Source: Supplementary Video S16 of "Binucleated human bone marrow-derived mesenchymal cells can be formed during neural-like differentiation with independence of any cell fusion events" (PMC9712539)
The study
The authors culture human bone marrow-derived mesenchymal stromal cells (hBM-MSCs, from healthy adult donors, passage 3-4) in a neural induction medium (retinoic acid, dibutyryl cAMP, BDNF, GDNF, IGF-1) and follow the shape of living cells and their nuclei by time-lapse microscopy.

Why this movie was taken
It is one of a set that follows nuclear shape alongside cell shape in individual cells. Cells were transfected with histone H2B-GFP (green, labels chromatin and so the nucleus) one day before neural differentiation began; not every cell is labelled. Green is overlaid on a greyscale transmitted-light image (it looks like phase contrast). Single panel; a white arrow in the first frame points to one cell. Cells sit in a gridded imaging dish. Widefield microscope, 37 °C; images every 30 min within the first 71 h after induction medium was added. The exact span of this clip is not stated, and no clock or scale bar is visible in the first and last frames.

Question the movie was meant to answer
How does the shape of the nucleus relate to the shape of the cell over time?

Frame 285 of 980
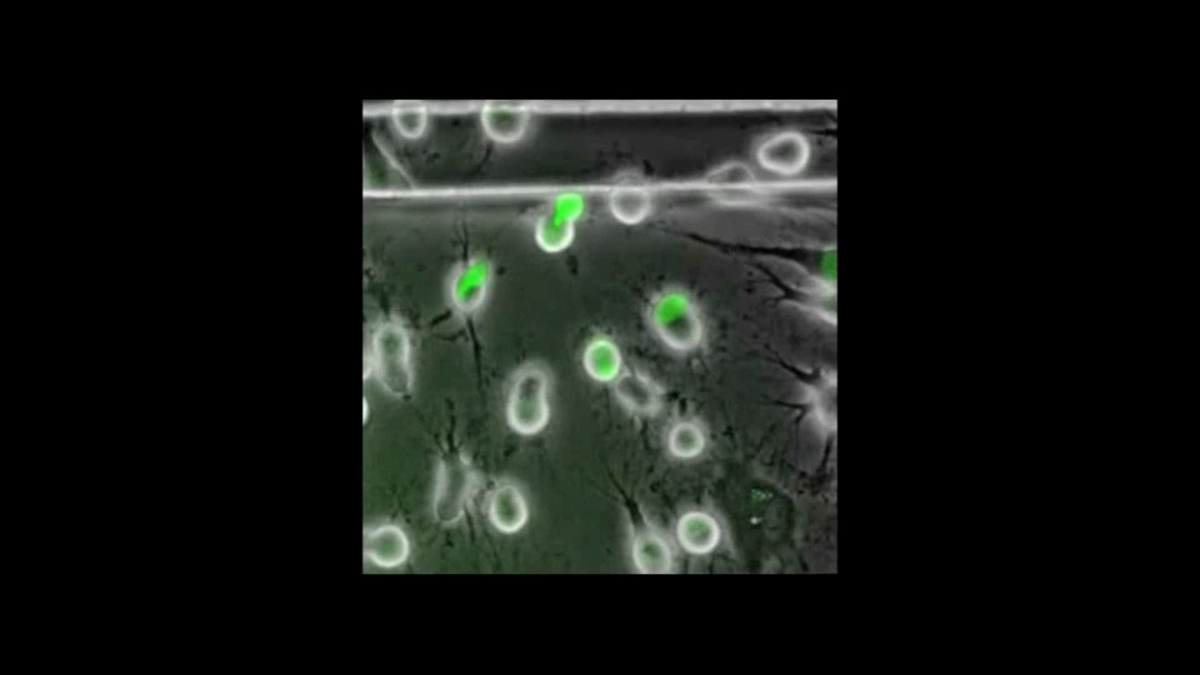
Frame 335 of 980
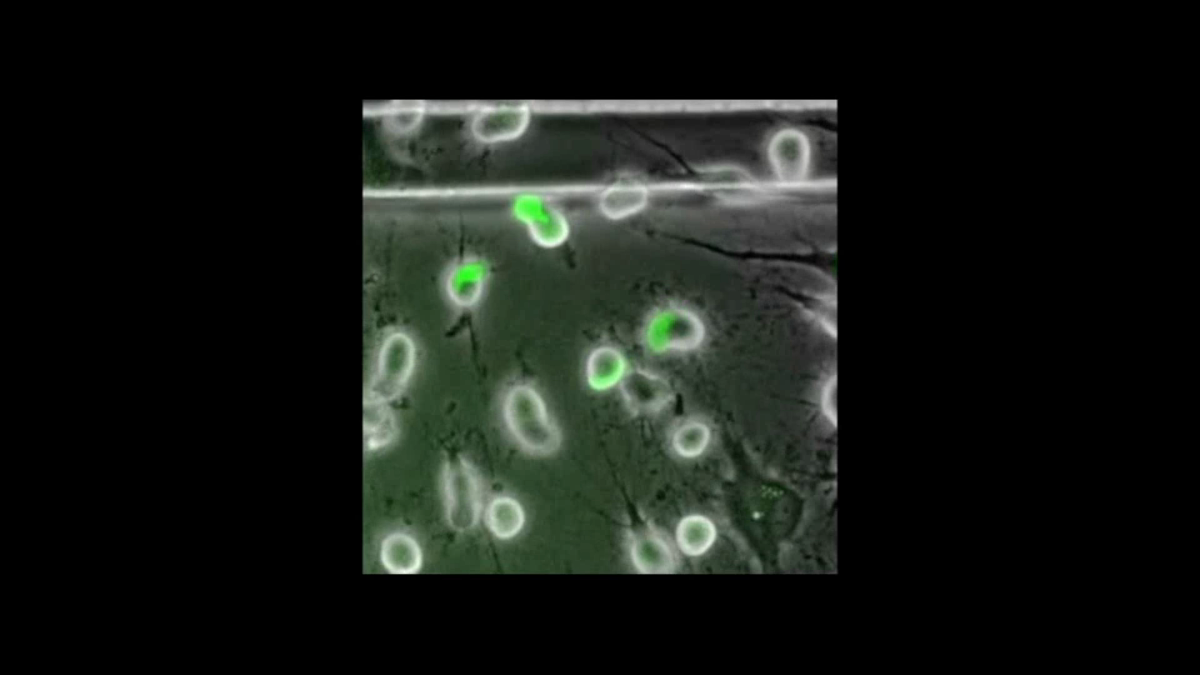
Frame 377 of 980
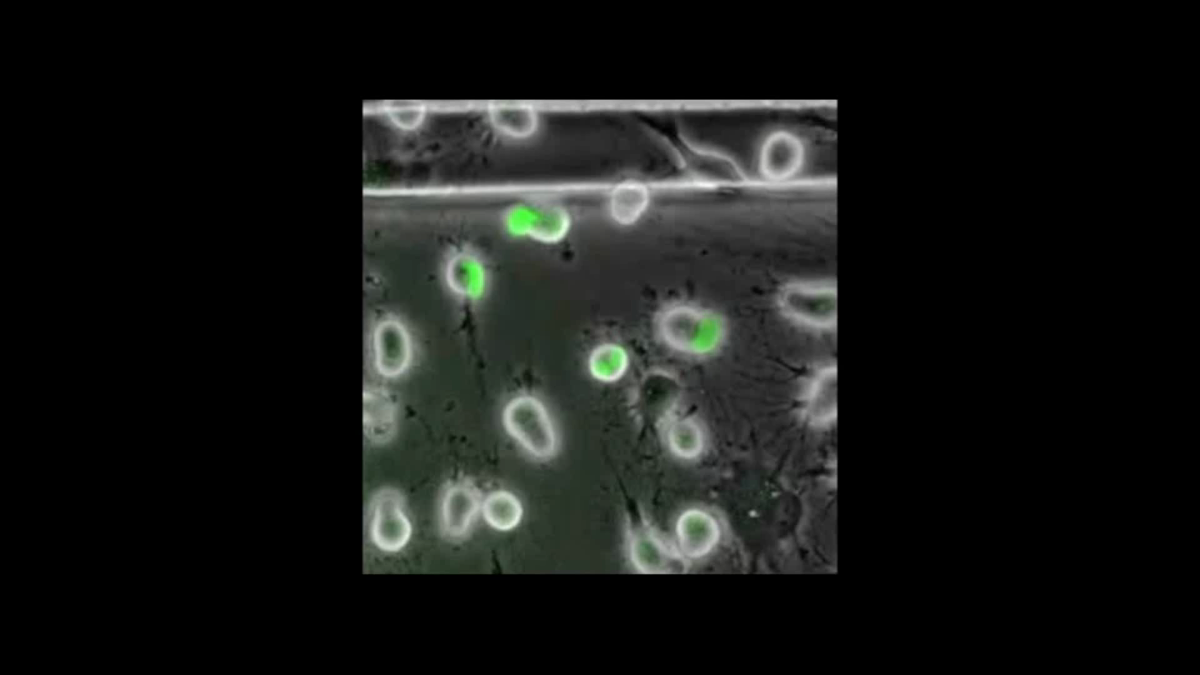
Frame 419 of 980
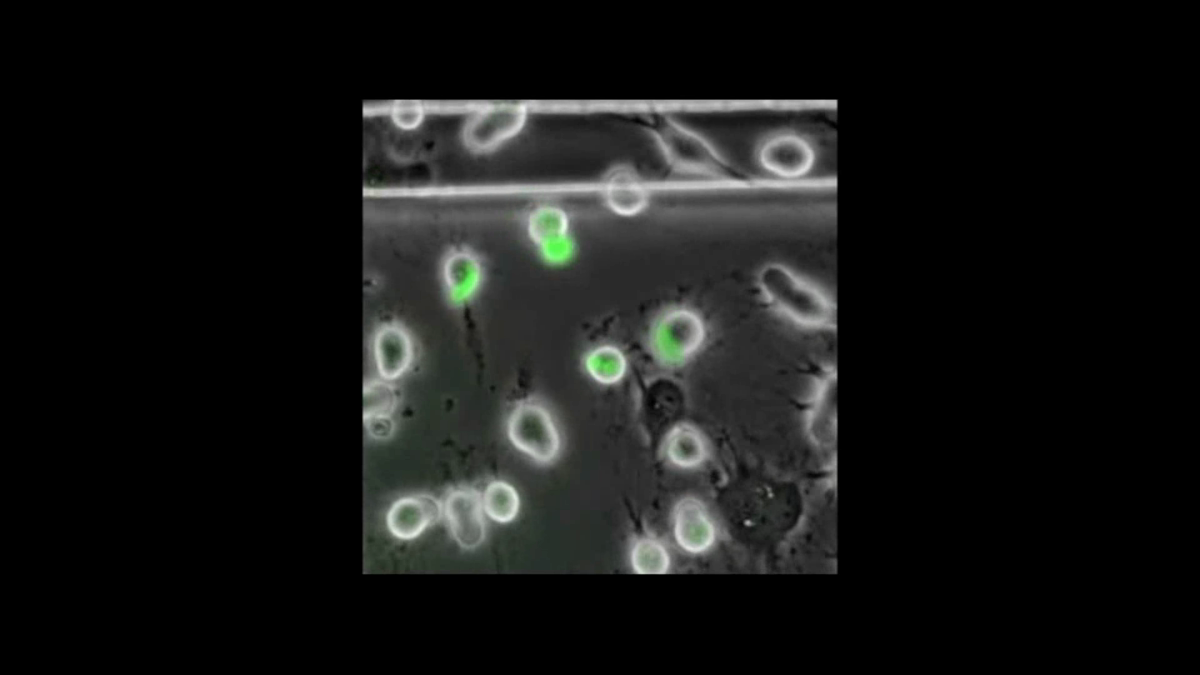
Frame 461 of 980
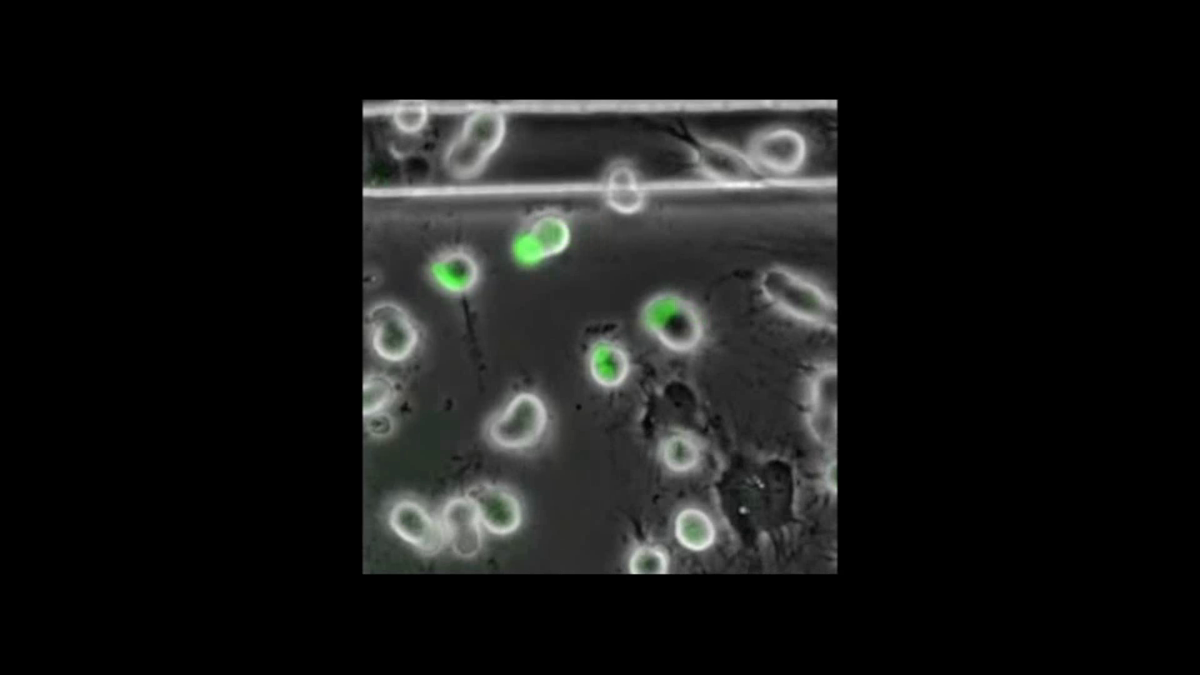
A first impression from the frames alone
Neighbouring compact cells circulate their nuclei in opposite directions, each keeping its own direction. Seen: the H2B-GFP mass of the right-hand cell makes about seven laps of the cell edge with pauses. The tapered cell's nucleus goes the other way and more slowly, passing a process that stays fixed. Inference: the turning force and its direction are generated inside each cell, so drift or dish rotation cannot explain both. Repeated one-way orbiting of an interphase nucleus for many hours in a rounded, adherent stromal cell goes beyond ordinary nuclear rocking. Cortical flow or dynein pulling through LINC complexes could drive it. Some steps approach half a turn at 30 min sampling, so direction is least secure there.

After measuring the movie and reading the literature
Two neighbouring cells circle their nuclei oppositely
In two rounded human stromal cells in one field, the nucleus travels round the cell edge for about 20 hours, clockwise about twice in one and apparently counter-clockwise several times in the other; the authors had already described nuclei moving round such cells, but not the direction or how long it is kept.

When these stromal cells round up in induction medium, the nucleus is pushed to one side and forms a cap on the cell. In Video S16 two such neighbours move that cap round the edge in opposite senses. This is one pair of cells, chosen after the fact; the pairing was not found in the four other movies that could be tested.

The movie has 118 different images, taken as 30 min apart, and hardly drifts. The tapered cell is the secure case: nearly still at first, then about two clockwise turns, 18 clear steps to none, no step above 54 degrees. The right-hand cell appears to make about seven counter-clockwise turns between frames 251 and 611, or six with a smoothed centre, with 24 clear steps to 2. Its count is softer. Seven steps exceed 110 degrees and carry 2.6 of those laps; were all seven misread, the net would be near zero. Small steps alone give about 3.5 net laps.

The follow-up paper reports nuclear speeds of 0.66 um/min on average and up to 1.3. On an orbit I estimate roughly at 43 um, that is half to nearly a whole lap between images, so fast clockwise motion could masquerade as slow counter-clockwise motion. I think this less likely, because backward steps of middling size are almost absent, but the restart after its pause was itself ambiguous.

Dish rotation is excluded. That force arises inside each cell is inference, and its source is untested. I first took the fixed dark process beside the tapered cell as evidence that the body does not turn. The cell, however, moved away from it, so it may only mark the dish. Rotation of the whole cortex remains open.

Across the tracked cells, three of eight circulate in a sustained way: these two and one in S8, where late steps are too large to read. The top cell here and the three cells in S6 mix, stop or jump; the S15 cell does not circulate. One S7 cell makes a lap by eye and turns back. Keeping one direction is thus a state of some cells. Two cells with random senses would differ half the time, so opposition needs no special cause.

The source paper already says the kidney-shaped nucleus moves rapidly around the cell. The figures for S8 and S16 could not be displayed. Hours-long nuclear rotation, in either sense, is known in other cells. What remains is a measured direction and persistence in two cells. Imaging every one to two minutes in many cells, with surface markers, would settle it.

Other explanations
1. Aliasing in the right cell, about 0.2. For: the follow-up paper's nuclear speed is 0.1-1.3, mean 0.66 um/min. With a scale read by eye from Fig. 4 (about 0.5 um/px, rough), the orbit is about 43 um, so those speeds cover half to nearly one lap per 30 min; seven steps exceed 110 deg; the restart after the pause is +120 deg. Against: one slowing runs smoothly (+111, +79, +46, +17), though the next does not (+65, +25, +48, +60, +5); only 2 steps lie between -20 and -110 deg, which slowing CW motion should produce. Does not apply to the tapered cell.
2. Rocking mistaken for laps: about 0.05 for the tapered cell (18:0); about 0.1 for the right cell (24:2, but ambiguous steps matter).
3. Whole-cell or cortex rotation carrying the nucleus: about 0.3, either cell. For: the bulging contour follows the nucleus; the tapered cell moved away from its process, which may be a strand on the dish. Against: the follow-up paper reports fixed cell projections while nuclei reposition. Not tested here.
4. Drift, dish rotation, splicing: below 0.02.
5. Stress or approaching death: about 0.2 for the tapered cell's late laps, since it shrinks to a bright ball by images 78-79; the right cell later spreads.

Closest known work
PMC9712539 (source, opened): nearest. Same cells, 'moves rapidly around the cell'; no direction, lap count or neighbour comparison in what was read.
PMC10848534 (opened in part): same group and cell system; nuclei reposition while projections stay put, speed 0.1-1.3 um/min. It anticipates the fixed-process argument. No handedness or persistence in the passages read; its movies were not viewed.
PMC12387757 (opened in part): Caco-2 nuclei spin for over 8 h at about 50 deg/h, always clockwise, actomyosin-driven; it also cites counter-clockwise rotation in other cells, both directions in single MDCK cells, and a model with random direction. Differs: nucleus spinning in a spread cell, not a peripheral nucleus orbiting a rounded one.
Left as new: a measured direction and persistence in two cells of this kind, with opposite senses side by side. Classic fibroblast papers on dynein or actomyosin rotation were searched for and not retrieved, so are leads only.

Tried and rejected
Drift and repeated frames as causes. Independent-step sign null replaced by a 4-image block null. Smoothed body centre as a check: right 6.05 laps, tapered unchanged, arrowed cell unstable, S6A and S6C unstable. Automatic tracks of the S7 middle cell and S10 rejected after viewing strips. The fixed process as proof against cell-body rotation: withdrawn, because the cell moved away from it. Memory of direction through the pause: withdrawn as a claim, since the restart step is ambiguous. Common chirality: not tested, too few cells.

